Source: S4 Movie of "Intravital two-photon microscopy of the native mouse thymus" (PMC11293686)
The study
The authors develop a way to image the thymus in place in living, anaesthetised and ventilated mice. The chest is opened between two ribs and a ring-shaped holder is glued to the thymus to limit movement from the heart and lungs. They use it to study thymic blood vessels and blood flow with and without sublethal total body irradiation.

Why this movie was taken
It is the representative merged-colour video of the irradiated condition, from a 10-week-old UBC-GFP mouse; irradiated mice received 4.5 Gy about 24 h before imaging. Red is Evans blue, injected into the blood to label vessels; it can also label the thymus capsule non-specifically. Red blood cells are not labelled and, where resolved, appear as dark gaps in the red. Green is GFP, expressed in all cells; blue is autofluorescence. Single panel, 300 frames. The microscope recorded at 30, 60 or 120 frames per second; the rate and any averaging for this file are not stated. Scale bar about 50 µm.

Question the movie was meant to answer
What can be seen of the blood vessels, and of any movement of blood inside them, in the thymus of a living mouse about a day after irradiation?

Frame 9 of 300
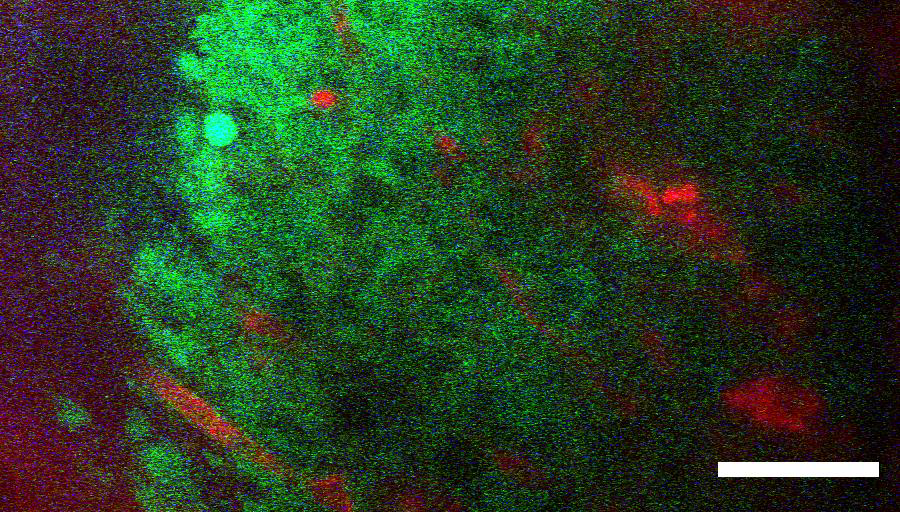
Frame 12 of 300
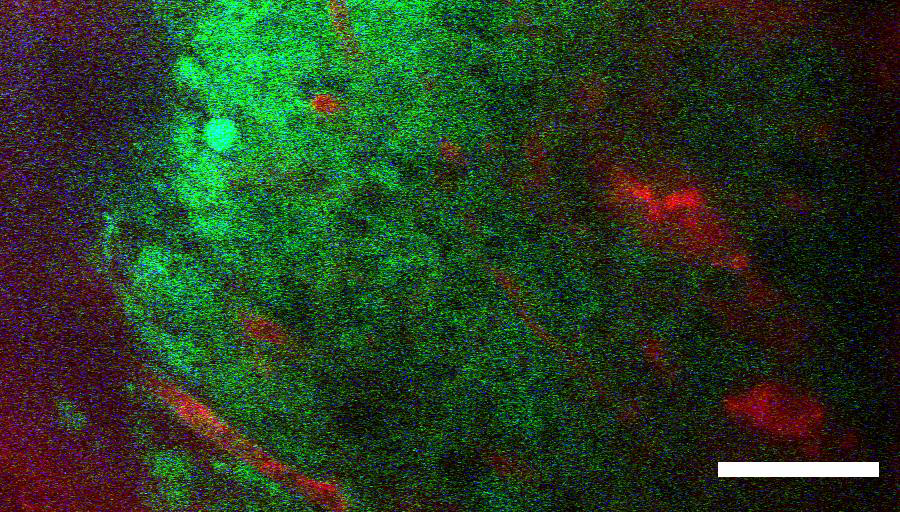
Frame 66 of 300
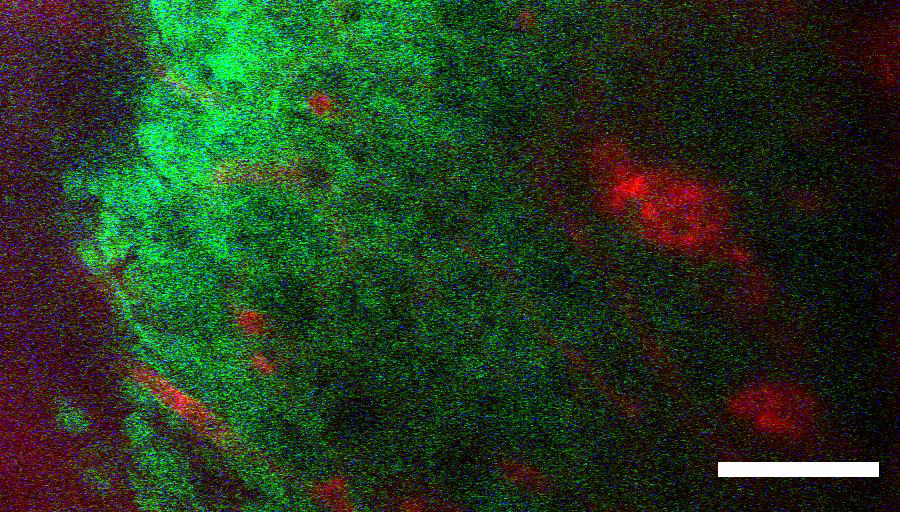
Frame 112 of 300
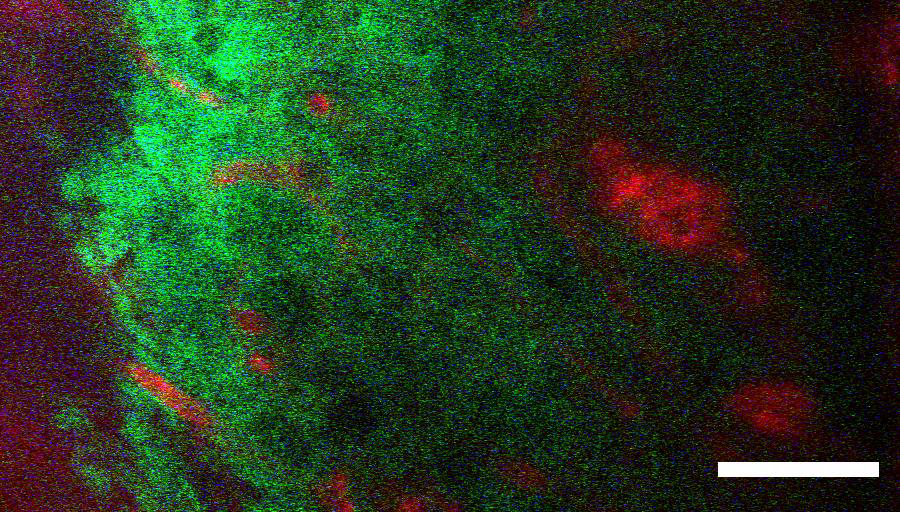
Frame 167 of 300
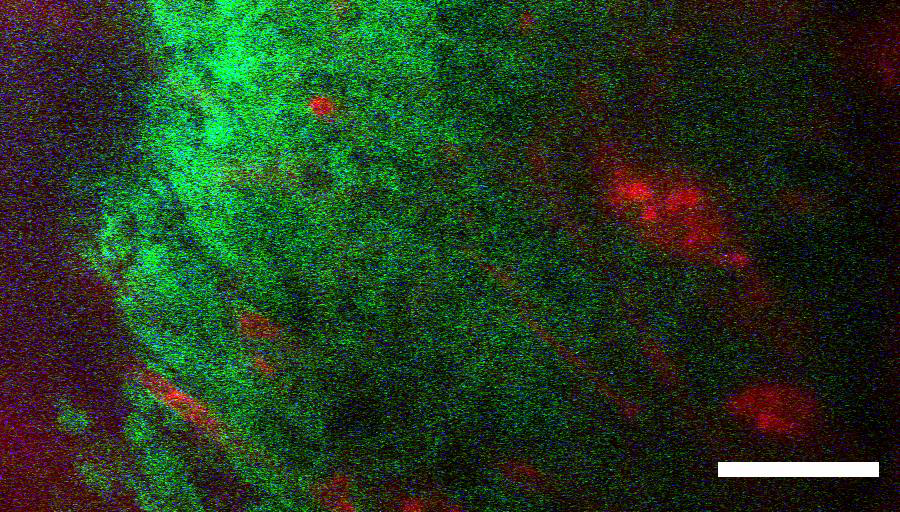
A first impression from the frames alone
Capillary flow nearly stops and then restarts. Seen in frames (earlier measurements): red-cell gaps advance about 4-6 µm per frame, then less than 1 µm around frame 94. A bright plasma plug stands just past the fork over frames 105-108, and by about frame 125 inward motion resumes at 3-6 µm per frame. Inference: a white cell lodged near the branch, redistribution between limbs, or compression by the stroke could each do this. One event in one vessel cannot be tied to irradiation, but transient capillary stalling is a measurable effect that mean speed would miss.

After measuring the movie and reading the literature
One thymus capillary briefly stalls, then restarts
In a living irradiated mouse, blood in one branch of a forked thymus capillary slowed, stood still for at least six movie frames with a plug of cell-free plasma just past the fork, and later flowed again, while it was moving in all 19 other breaths where its flow could be measured with confidence.

What cannot be said comes first: the cause was not testable, and one event in one vessel of one animal says nothing about irradiation.

The thymus moves in depth every 11.1 frames, so the forked capillary is seen only in short visits. After registering each visit and subtracting what the vessel should look like at that depth, red-cell gaps and plasma segments form diagonal streaks running away from the fork. Outside frames 92-119, all 19 visits with a confident depth-matched pair show flow, median 4.3 µm per frame. In frames 92-96 movement falls from 4.0 to 0.9 µm. In frames 103-108 it is about zero: patterns match in place at r 0.91-0.97, the five highest values in the movie, and the distal stem is frozen as well as the bright plug. In 115-119 movement still looks near zero, but pair 115/118 is no more alike than some flowing pairs, so this visit is only probable. By 125-130 flow is back at 2.5-5.0 µm. The stop therefore lasted between 6 and about 29 frames: 0.2-1 s at an assumed 30 frames/s.

The plug front lies about 8 µm nearer the fork in frame 115 than in 108. Backflow could do this, but the distal cells do not support it, and frame 118 matches 108 best in the opposite direction.

Focus change is a poor explanation, because pairs are depth-matched. Regular ventilator compression would recur and does not. The vessel did not visibly narrow. Three other vessels did not freeze in 103-108, but their signal is weak, and one looked unchanged in 115-117 by one measure. No persistent green cell sits in the visible lumen, though frame 107 has one unrepeated green excess, and a blocker could be out of view. An unseen blocker, redistribution at the fork and a one-off pressure change all remain.

In the untreated movie, 0 of 2 measurable capillaries stopped fully in 300 frames, although one had slow intervals.

The paper reports mean velocity, not significantly different after irradiation, and I found no mention of stalls (Fig 3). The nearest paper I opened describes brief, self-resolving capillary stalls in brain. I found no report in thymus. This is a new case of a known kind: a caution that mean speed hides stalls, resting on one clear event.

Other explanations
Focal-plane movement or registration error: about 5%. Pairs are depth-matched; the same code finds flow in this vessel at the same depths, and a similar measurement finds continuous flow in S2.

Fixed wall or perivascular signal: under 3%; the long plug is confined to the event and its front changes position.

Duplicate frames: excluded; minimum frame difference 28 grey levels.

Frame-rate aliasing: under 5%; irregular patterns match at small shifts and slowing is graded.

Regular ventilator-stroke compression: about 5%; absent in 19 of 19 other confident visits. A one-off pressure or whole-field change: about 20%, weakly opposed by a check.

Lodged white cell: about 25%, untested outside the visible stem. No persistent green cell in the visible stem (averaged residual -14 to +18; bright GFP cells 115-158 in raw level). Against that, frame 107 has a green residual of 45, above the maximum elsewhere (37), but it is defocused and not repeated in 106 or 108. A faint GFP cell could be missed.

Redistribution at the fork: about 25-30%, untested; limb split-frame reliability is only -0.2 to 0.6.

Red-cell packing downstream: about 15%, untested.

Backflow: suggested by the plug front lying about 8 µm nearer the fork and a whole-window match (108>115, -8.7 µm, r 0.90; null 99% 0.85). Against it, the distal-only match (r 0.84-0.87) is below its null 95% (0.93-0.95), and 108>118 matches best at about +3 µm (r 0.93-0.94), the opposite direction. A new plug is equally possible.

Irradiation effect: cannot tell; 1 event, 1 vessel, 1 animal.

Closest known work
Nearest opened: PMC10495839, Bessel-beam two-photon study of brain capillary stalls. Same: transient stops in single capillaries that recover, most under 8 s, brief ones missed by slow methods. Differs: brain cortex, hundreds of capillaries, minimum stall 1.75 s. What is left as new: one shorter example in the native thymus, with no rate and no cause.
PMC8087980 (opened): skeletal muscle; vessels stopped for >=10 s are scored non-flowing; no sub-second stalls in the passages read.
PMC4641192 (opened): no passage matched stop, reversal or leukocyte.
PMC12340613 (abstract only): brief brain stalls and oxygen.
PMC8962364 (abstract only): pericyte loss and leukocyte-related stalling in brain.
PMC6750893 (abstract only): red cells balance outflow velocities at capillary forks.
PMC4426918 (abstract only): ear microcirculation after 90 Gy; different tissue, dose and time.
Thymus searches returned only the source paper as intravital native-thymus flow.

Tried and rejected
Regular stroke compression: flow in 19 of 19 other confident visits. Vessel narrowing: width unchanged. Green leukocyte in the visible lumen: none persistent. Whole-field pause: weakly opposed only (capC in a check is ambiguous). Sibling-limb flow: pair r is low but so is split-frame reliability, so not claimed. Backflow: distal-only test not above null, and 108>118 points the other way, so not claimed. deepcap, vesD and the S2 'loop' vessel: no usable velocity.

